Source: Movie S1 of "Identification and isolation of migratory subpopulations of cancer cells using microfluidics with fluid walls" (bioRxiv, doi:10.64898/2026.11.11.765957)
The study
The authors print dumbbell-shaped culture circuits in standard Petri dishes. The walls are the interface between culture medium and an immiscible oil (FC40). Each dumbbell has two chambers (1.8 x 1.8 mm) joined by a narrow conduit (1 mm long, 0.2 mm wide). About 500 human PC3 prostate cancer cells are seeded in the right chamber in serum-free medium and left about 3 h to attach; medium with 20% fetal bovine serum, the intended chemoattractant, is then added to the left chamber.

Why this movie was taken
It is part of the basic description of the assay, following live cells in the dumbbells after serum is added. Six separate dumbbells are stitched together (two columns, three rows). Phase contrast is grey; green is eGFP expressed by the PC3 cells. Faint lines outline the dumbbells. Images were taken hourly, with the clock in hours at top left; assays were imaged for about 3 days. The sequence is looped three times, so the clock restarts. Scale bar 1 mm.

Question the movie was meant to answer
How do the cells' positions and shapes change over time in each dumbbell, if at all?

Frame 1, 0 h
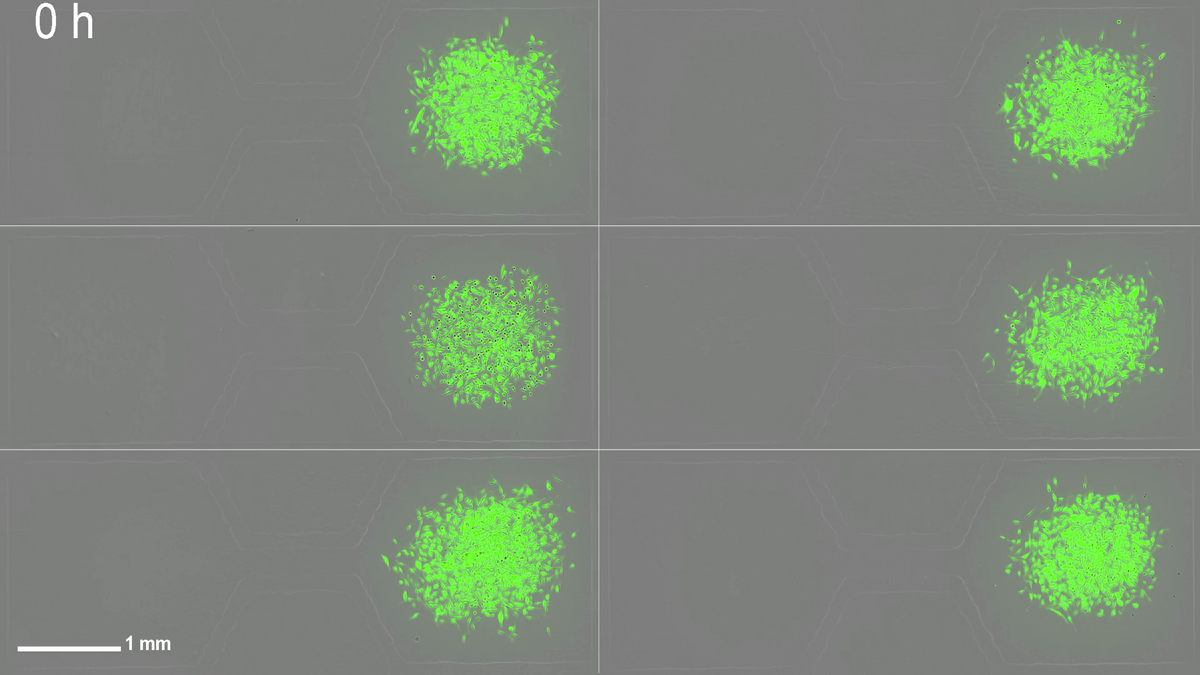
PC3 cells, a motile, androgen-independent line from a prostate cancer bone metastasis, sit in one chamber of each dumbbell, and the conduit is their only route to the serum-loaded chamber. Such cells generally crawl by pushing out actin-rich protrusions, gripping the substrate through integrins and pulling up the rear with actomyosin. Serum supplies growth factors, lipids such as LPA, and adhesion proteins, so it can steer cells, speed them up, help them spread and drive division. As it diffuses through the conduit it should form a gradient, not visible here, which probably flattens over a day or more as proteins mix. The test is whether cells head for the conduit or simply scatter and multiply in all directions.

At 0 h no migration toward serum is evident: eGFP-expressing cells form a compact, roughly round patch in every seeded chamber, while the conduits and serum chambers hold no evident cells. The patch probably reflects where the cells settled. Most have attached and spread, with spindle or polygonal bodies and a few elongated cells at the margin. The middle-left dumbbell differs: many of its cells are small and round with dark centres. They could be in mitosis, when cells dismantle focal adhesions and round up (PMC9106588), or still attaching; a single image cannot tell these apart. The few outliers facing the conduit do not yet show directed movement.

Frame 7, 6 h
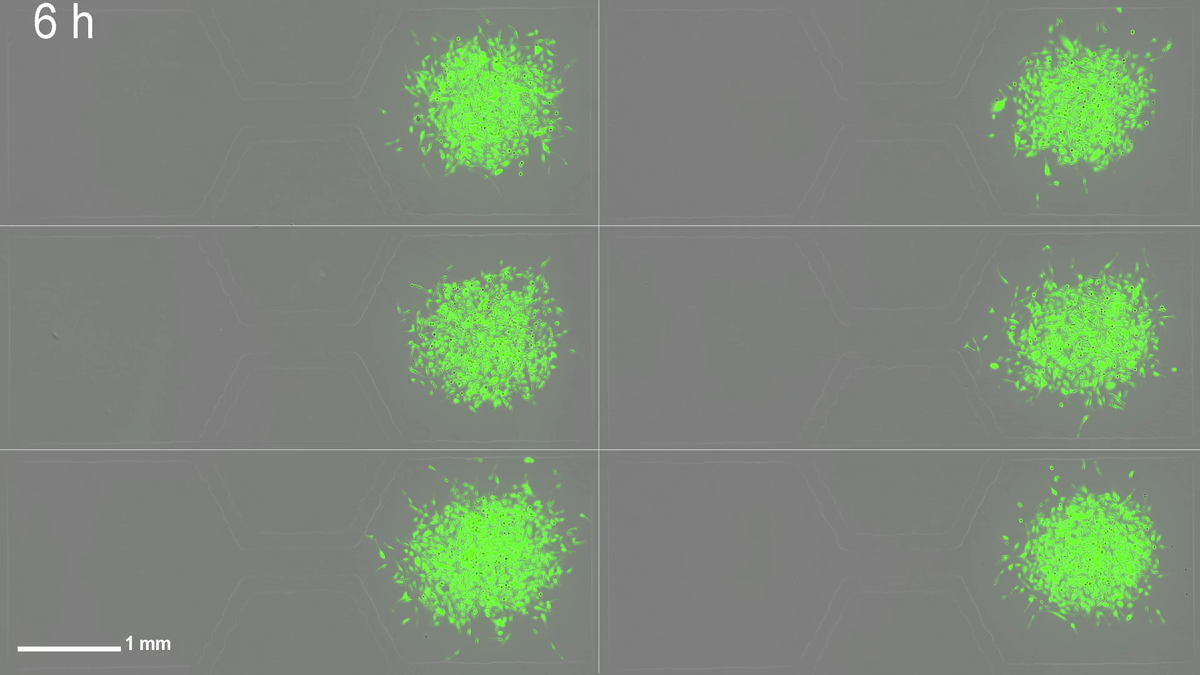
Over these 6 h some PC3 cells divide and others at the patch edges begin to crawl outward, but not clearly toward serum. In the middle-left dumbbell, several dark-centred round cells at the margin prove to be in mitosis: one becomes two-lobed within 1-2 h and two spindles by 3 h, another gives a pair by about 5 h, and an elongated cell on the side away from the conduit rounds at 1 h and is two cells by 4 h. The number of such round cells falls steeply over these hours, mostly in the first three, while spread cells fill the gaps. That fits a wave of division, perhaps with some late attachment in the crowded core, where outcomes cannot be followed.

In the other dumbbells, elongated cells leave the margin on several sides. A few advance toward the conduit by 0.1-0.3 mm at most, while others move sideways or away. The dense cores keep their place, probably because neighbours block movement, whereas edge cells have free substrate and typically shift 20-30 µm per hour. The first serum molecules could have diffused through the conduit by now, so general stimulation of motility is possible, but crowding alone could cause this scatter. No cells occupy the conduits.

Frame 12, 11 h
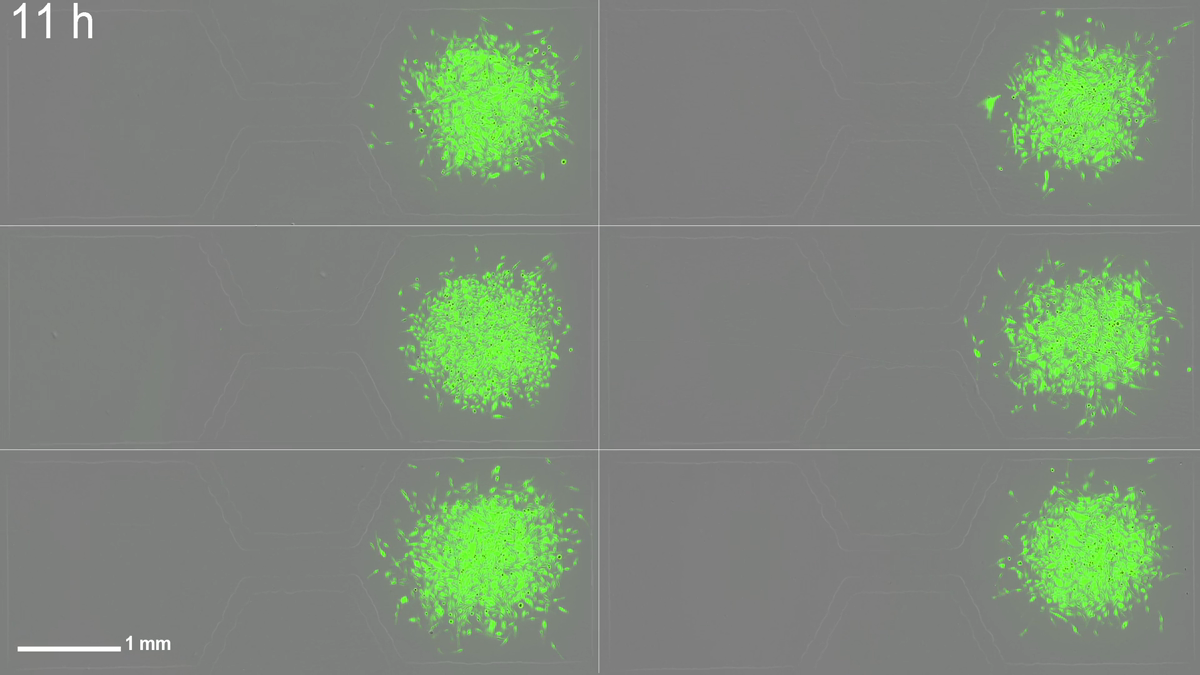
The PC3 patches keep loosening at their edges by slow individual crawling, still without a shared direction toward serum. In the top-left and middle-right dumbbells a few leaders gain roughly 0.1-0.2 mm toward the conduit over 5 h (about 20-40 µm/h), but other cells move toward the side and far walls, and every conduit remains empty. If serum is acting, this fits general stimulation of motility or release from crowding as well as attraction.

Beside the conduit in the top-right dumbbell, a large eGFP-bright cell or small clump changes from a compact to a branched outline while barely advancing, so protrusion is not yielding much net travel.

In the middle-left dumbbell the patch becomes denser, with smaller and more closely packed cells, and eGFP-expressing cells now cover about 30% more area than at 0 h. The divisions already seen there, together with spreading, can explain this. An isolated edge cell that had been elongated and crawling outward rounds up into a dark-centred ring by 10 h and stays so at 11 h, as cells do on entering mitosis. In the bottom-right dumbbell an edge cell rounds at about 8 h but lengthens again by 10 h with no clear second cell, so rounding alone does not prove division.

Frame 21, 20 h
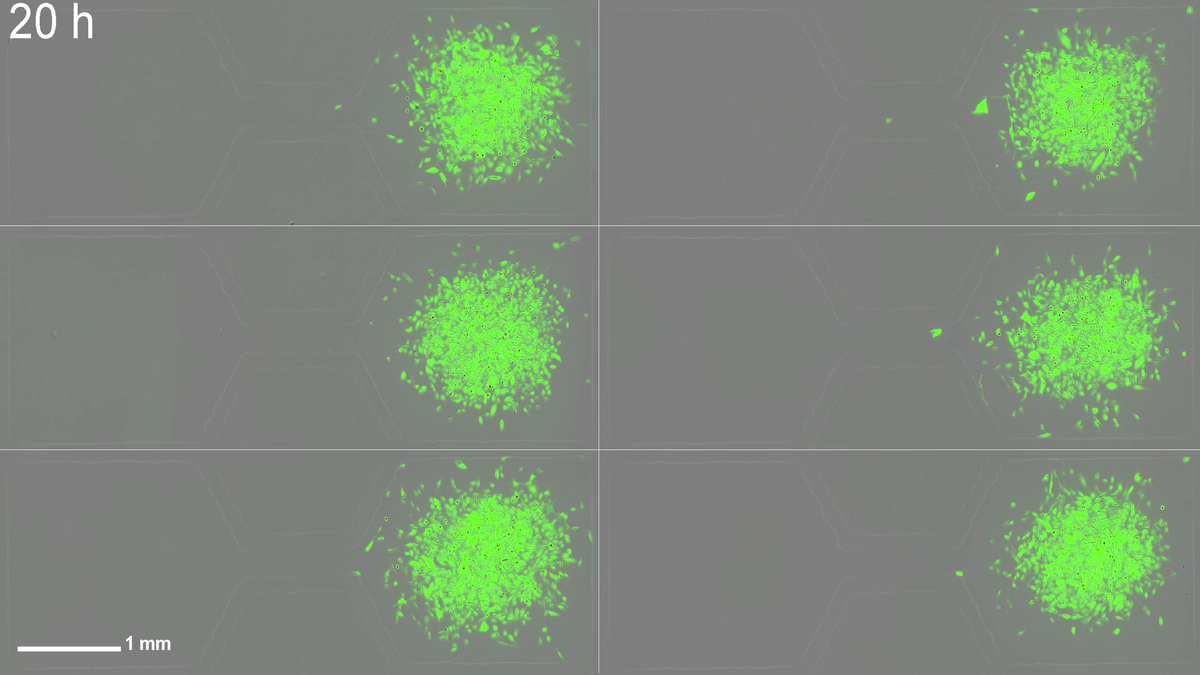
The first PC3 cells now enter the conduits, but as lone pioneers ahead of patches that hold their outline. By 20 h the top-left, top-right and middle-right dumbbells each have a cell inside the conduit, and the bottom pair each have one near its mouth; none has reached the serum chamber. In the top-left and middle-right, the leaders gain about 0.3 mm over 9 h (roughly 35 µm/h), consistent with sustained crawling. The middle-right leader is a large cell that passes thinner cells which had been ahead of it, so the first into a conduit is not simply the one that started nearest.

The small top-right cell is much faster. It sets out from the side of the patch around 12 h, passes the large branched cell at about 130 µm/h, and then covers about 0.7 mm in 4 h (nearly 180 µm/h). Its steady, curving path and changing outline favour an unusually motile cell over one swept along by flow. The large cell advances less than 0.1 mm.

Leaders in several dumbbells strengthen the case for serum guidance. Yet cells also reach the far corners, and the conduit simply offers the longest open path, so random scatter remains possible. Division continues alongside: a rounded edge cell splits into two at 12 h in the middle-left, and another at about 17 h in the bottom-right.

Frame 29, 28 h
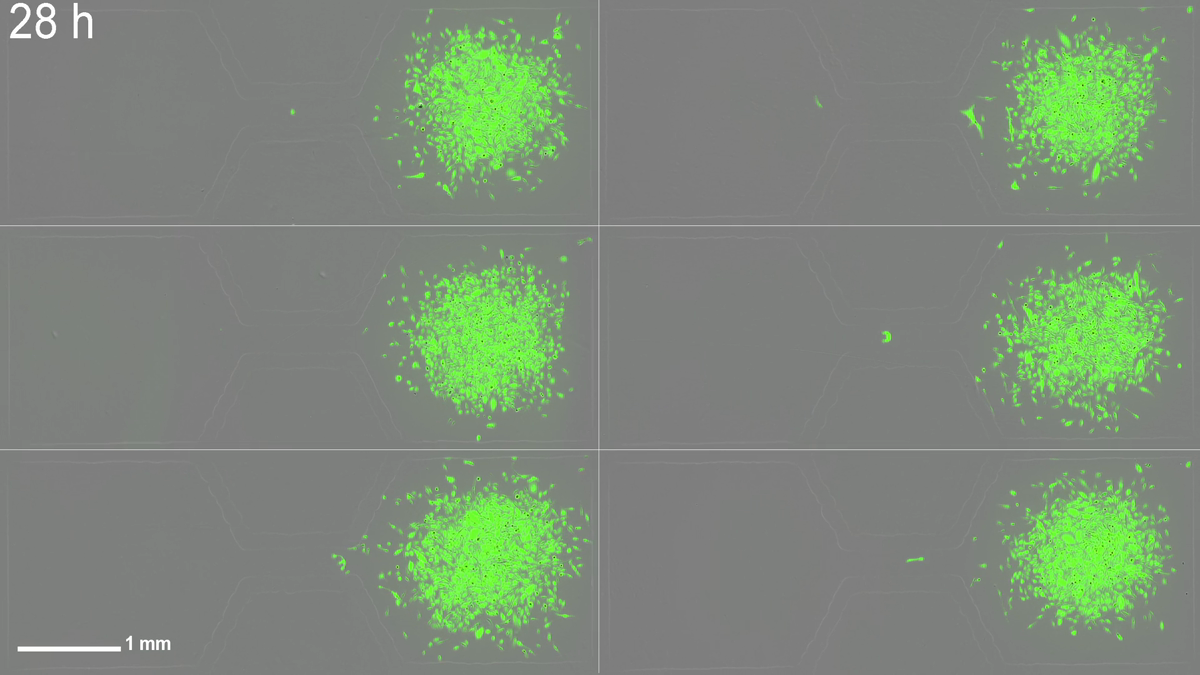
The lone PC3 pioneers keep crawling along the conduits, all toward serum and without visible reversal, while the patches behind them keep their outline. Leaders in the top-left, middle-right and bottom-right dumbbells each gain about 0.4-0.5 mm in 8 h (roughly 55 µm/h). The small top-right cell slows to about 85 µm/h but moves steadily, and by 28 h has left the conduit and elongated in the widening mouth of the serum chamber.

The bottom-left dumbbell gains its pioneer by overtaking. The thin cell that had waited at the mouth rounds into a dark-centred ring at about 23 h, and a longer, brighter cell from behind passes it and enters the conduit by 27-28 h.

The middle-right leader advances as a crescent with its hollow side toward serum, and the bottom-left one enters in a similar curved, branched form. Their fronts may be broad lamellae too thin to show much eGFP, with the thicker body trailing. The bottom-right leader instead stretches along the conduit, while the large top-right cell or clump branches again and barely advances.

This persistence strengthens the case for serum guidance, though conduit walls also restrict turning. Only a few cells respond: the middle-left conduit remains empty, and edge cells elsewhere still scatter at around 20 µm/h.

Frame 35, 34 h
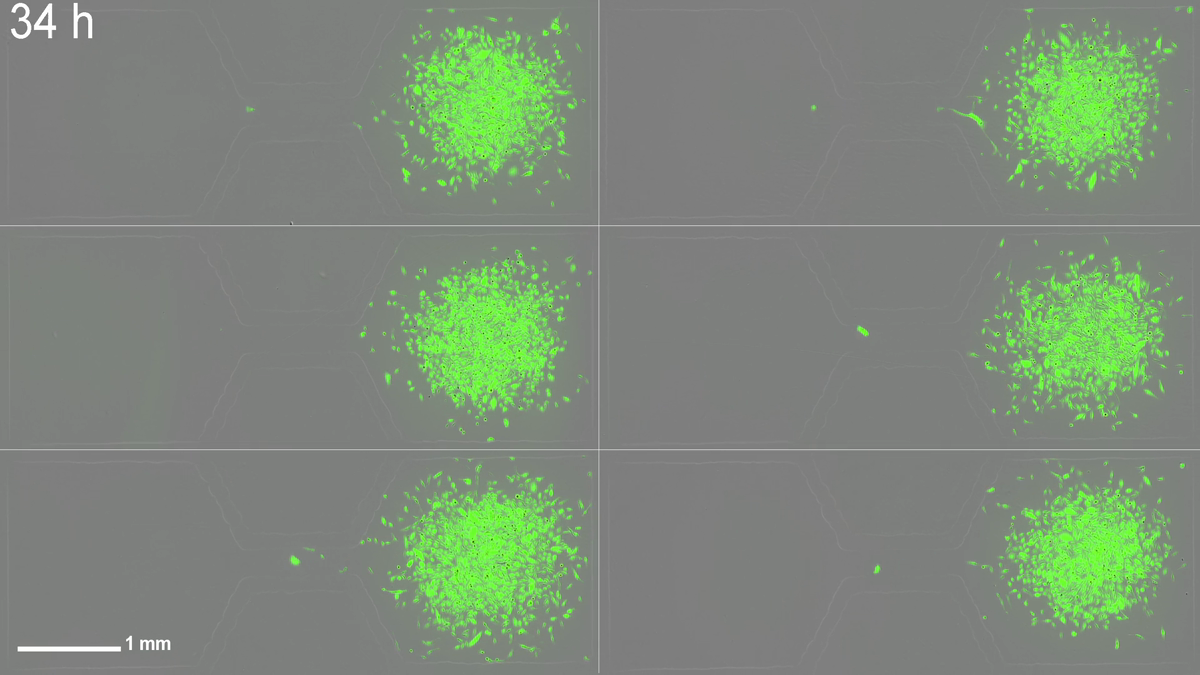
The PC3 pioneers keep advancing toward serum, but at different speeds, and followers now appear behind some of them. The top-left, bottom-left and bottom-right leaders each gain about 0.4 mm in 6 h (60-75 µm/h), bringing the top-left one to the serum end of its conduit. Several fainter cells trail the bottom-left leader, separately rather than as a sheet.

Speed and shape are only loosely linked. The middle-right leader keeps its crescent until about 31 h, then becomes oblong and oblique while covering only about 0.2 mm, perhaps as its broad front narrows. The bottom-right leader stretches, shortens and turns, probably through repeated protrusion and rear retraction.

The top-right cell at the serum chamber's mouth becomes compact and nearly stops. A flattened gradient, weaker grip or mitotic rounding could explain this; it does not divide. The large cell or clump behind it draws out a thin process that reaches into the conduit without its body advancing.

The middle-left conduit remains empty. In the middle-right patch an edge cell rounds at about 32 h, is a doublet at 33 h and two spread cells at 34 h. Another cell nearby stays round throughout, so cells are still multiplying but not every round cell is dividing.

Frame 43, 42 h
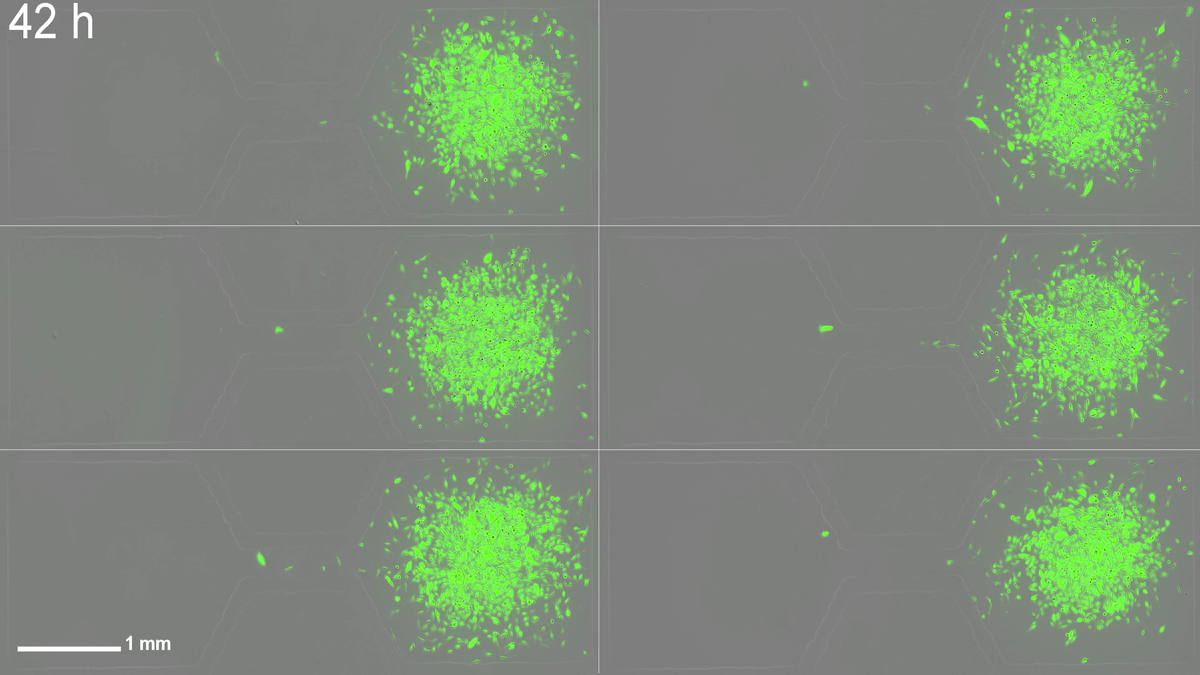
Migration toward serum is now shared by all six dumbbells, still through only a few PC3 cells each. The middle-left conduit, empty until now, gains a pioneer that leaves the patch edge and covers about 0.8 mm in 8 h (roughly 100 µm/h), fastest early on. Its late start suggests that cells differ in when they polarize or find the entrance.

The top-left leader exits the conduit, then climbs the serum chamber's sloping wall; the top-right pioneer also resumes moving, largely sideways. Such turning could reflect a shallow gradient beyond the conduit, guidance by the wall, or freedom to wander, so the conduit may have imposed some of the earlier straightness. The bottom-right and middle-right leaders pass the serum end.

Separate followers are strung out behind the bottom-left leader, and others enter the top-left and middle-right conduits and reach the bottom-right mouth. They could be following the same cue or a deposited trail.

In the top-right, the large cell's process grows to about half a millimetre by 38 h while its body stays at the entrance. By 42 h the connecting thread is no longer visible and a faint eGFP-bearing piece remains in the conduit. It is probably the process tip, left behind when the thread broke or thinned, rather than a new follower, although a thin cell that had been touching the process would look similar.

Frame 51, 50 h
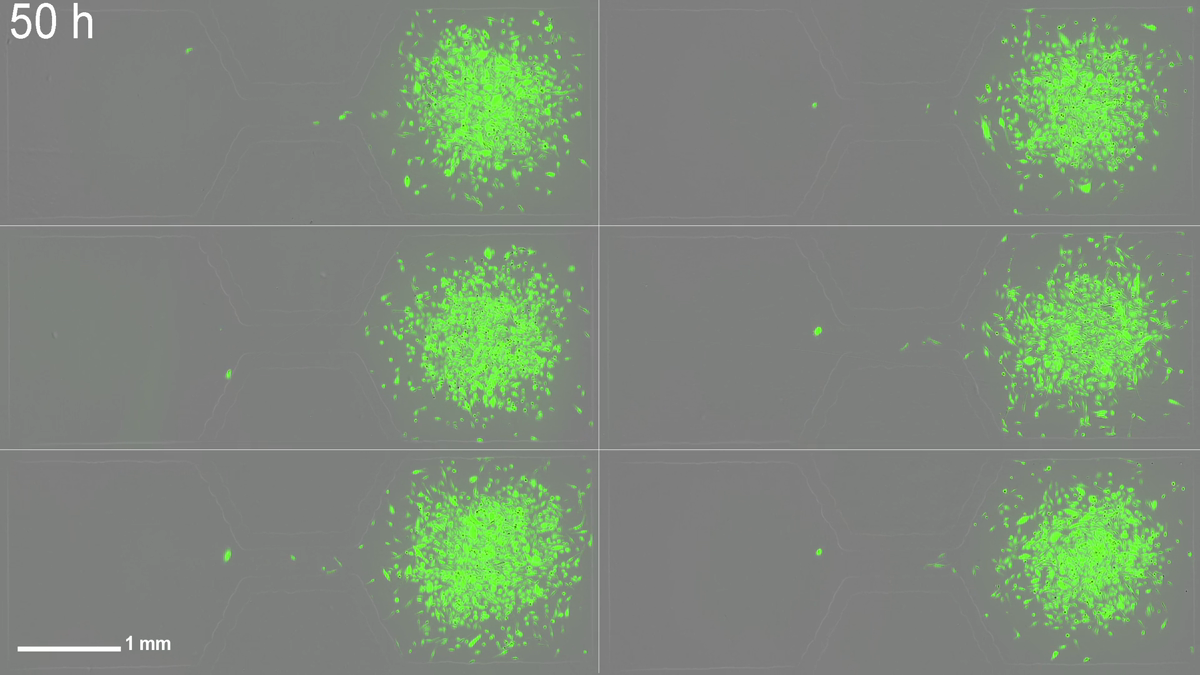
Two things change in this interval: all six PC3 pioneers are out of their conduits and most lose their straight course, while cells in the seeded patches begin to stop moving. Edge cells that had typically shifted about 20 µm per hour now shift roughly 5-16 µm, first and most strongly in the bottom-left, then the top-left. Scatter is therefore winding down. Depleted or acidified medium in these small volumes, a faded serum gradient, or crowding could each cause it; the movie does not report which.

The middle-left leader keeps pace, covering about 0.65 mm (roughly 80 µm/h), but veers to the serum chamber's sloping wall. The top-left leader leaves that wall for open chamber and the bottom-left leader clears its exit (35-40 µm/h each). The top-right and bottom-right leaders instead wander about 0.2 mm, mostly sideways, the former slightly backward. Both the loss of confining walls and a flattened gradient would leave cells with little direction to follow.

The middle-right leader rounds by about 45 h and nearly stalls. It stays compact for hours without dividing, so weakened adhesion or poor polarity seems likelier than normal mitosis.

Thin followers advance slowly in the middle-right and gather at the top-left and bottom-right entrances. The lead bottom-left follower turns back by about 0.1 mm after 44 h, and the large top-right cell turns across the entrance rather than entering.

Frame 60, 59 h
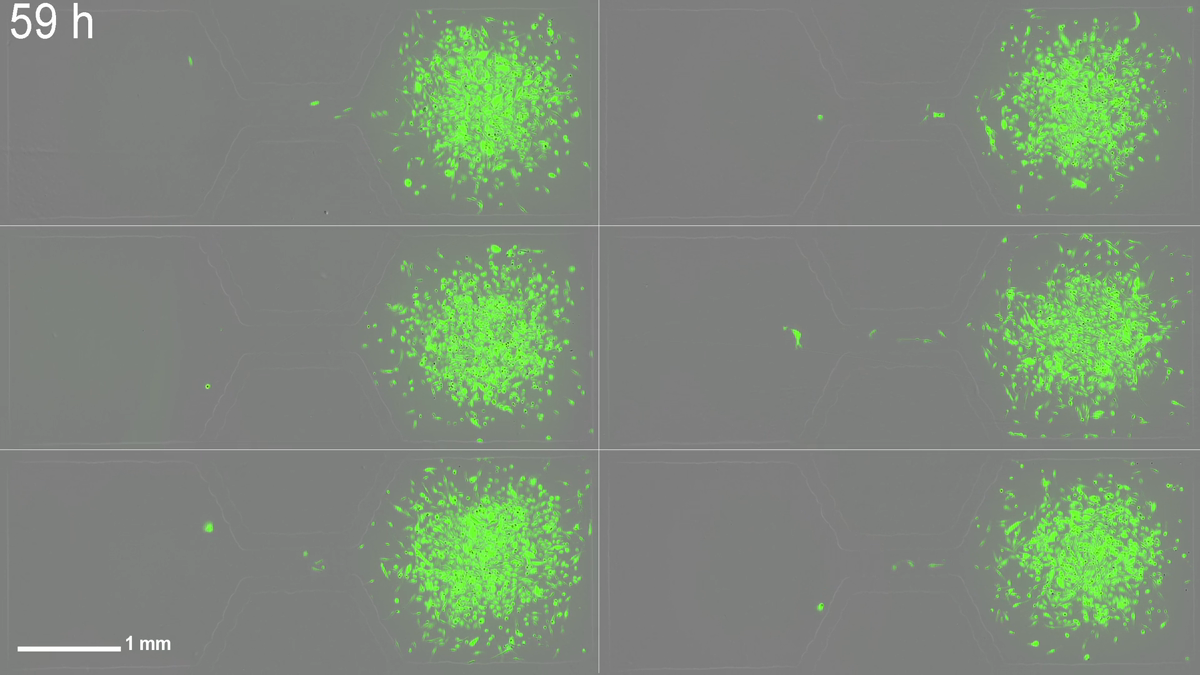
The PC3 patches now come almost to rest in all six dumbbells: edge cells typically shift only 3-7 µm per hour, against about 20 before 40 h, and many keep the same position and outline for hours. The large-scale scatter has ended, whatever the cause, while a few cells in the conduits and serum chambers still travel. Those few may be in fresher, serum-richer medium, less crowded, or simply more motile.

The bottom-right leader moves sideways and slightly back, then follows the sloping wall, covering about 0.5 mm in 9 h. The bottom-left leader climbs obliquely by about 0.3 mm, whereas the two top leaders shift little. There is no shared direction deeper into serum.

The rounded middle-right leader extends processes from about 53 h, becomes branched and resumes advancing by about 0.2 mm. Its rounding was therefore reversible. The middle-left leader does the opposite, shrinking by about 55 h to a small, dark-centred ring that stays undivided to 59 h, long for a normal mitosis; weak attachment, stress or a mitotic arrest could explain it.

Followers split. A bright cell enters the top-left conduit and overtakes the original lead follower, which backs up by about 0.2 mm. Lead followers in the middle-right and bottom-right gain 0.3-0.4 mm, the bottom-left one slips back about 0.1 mm, and a bright cell enters the top-right conduit around 56 h.

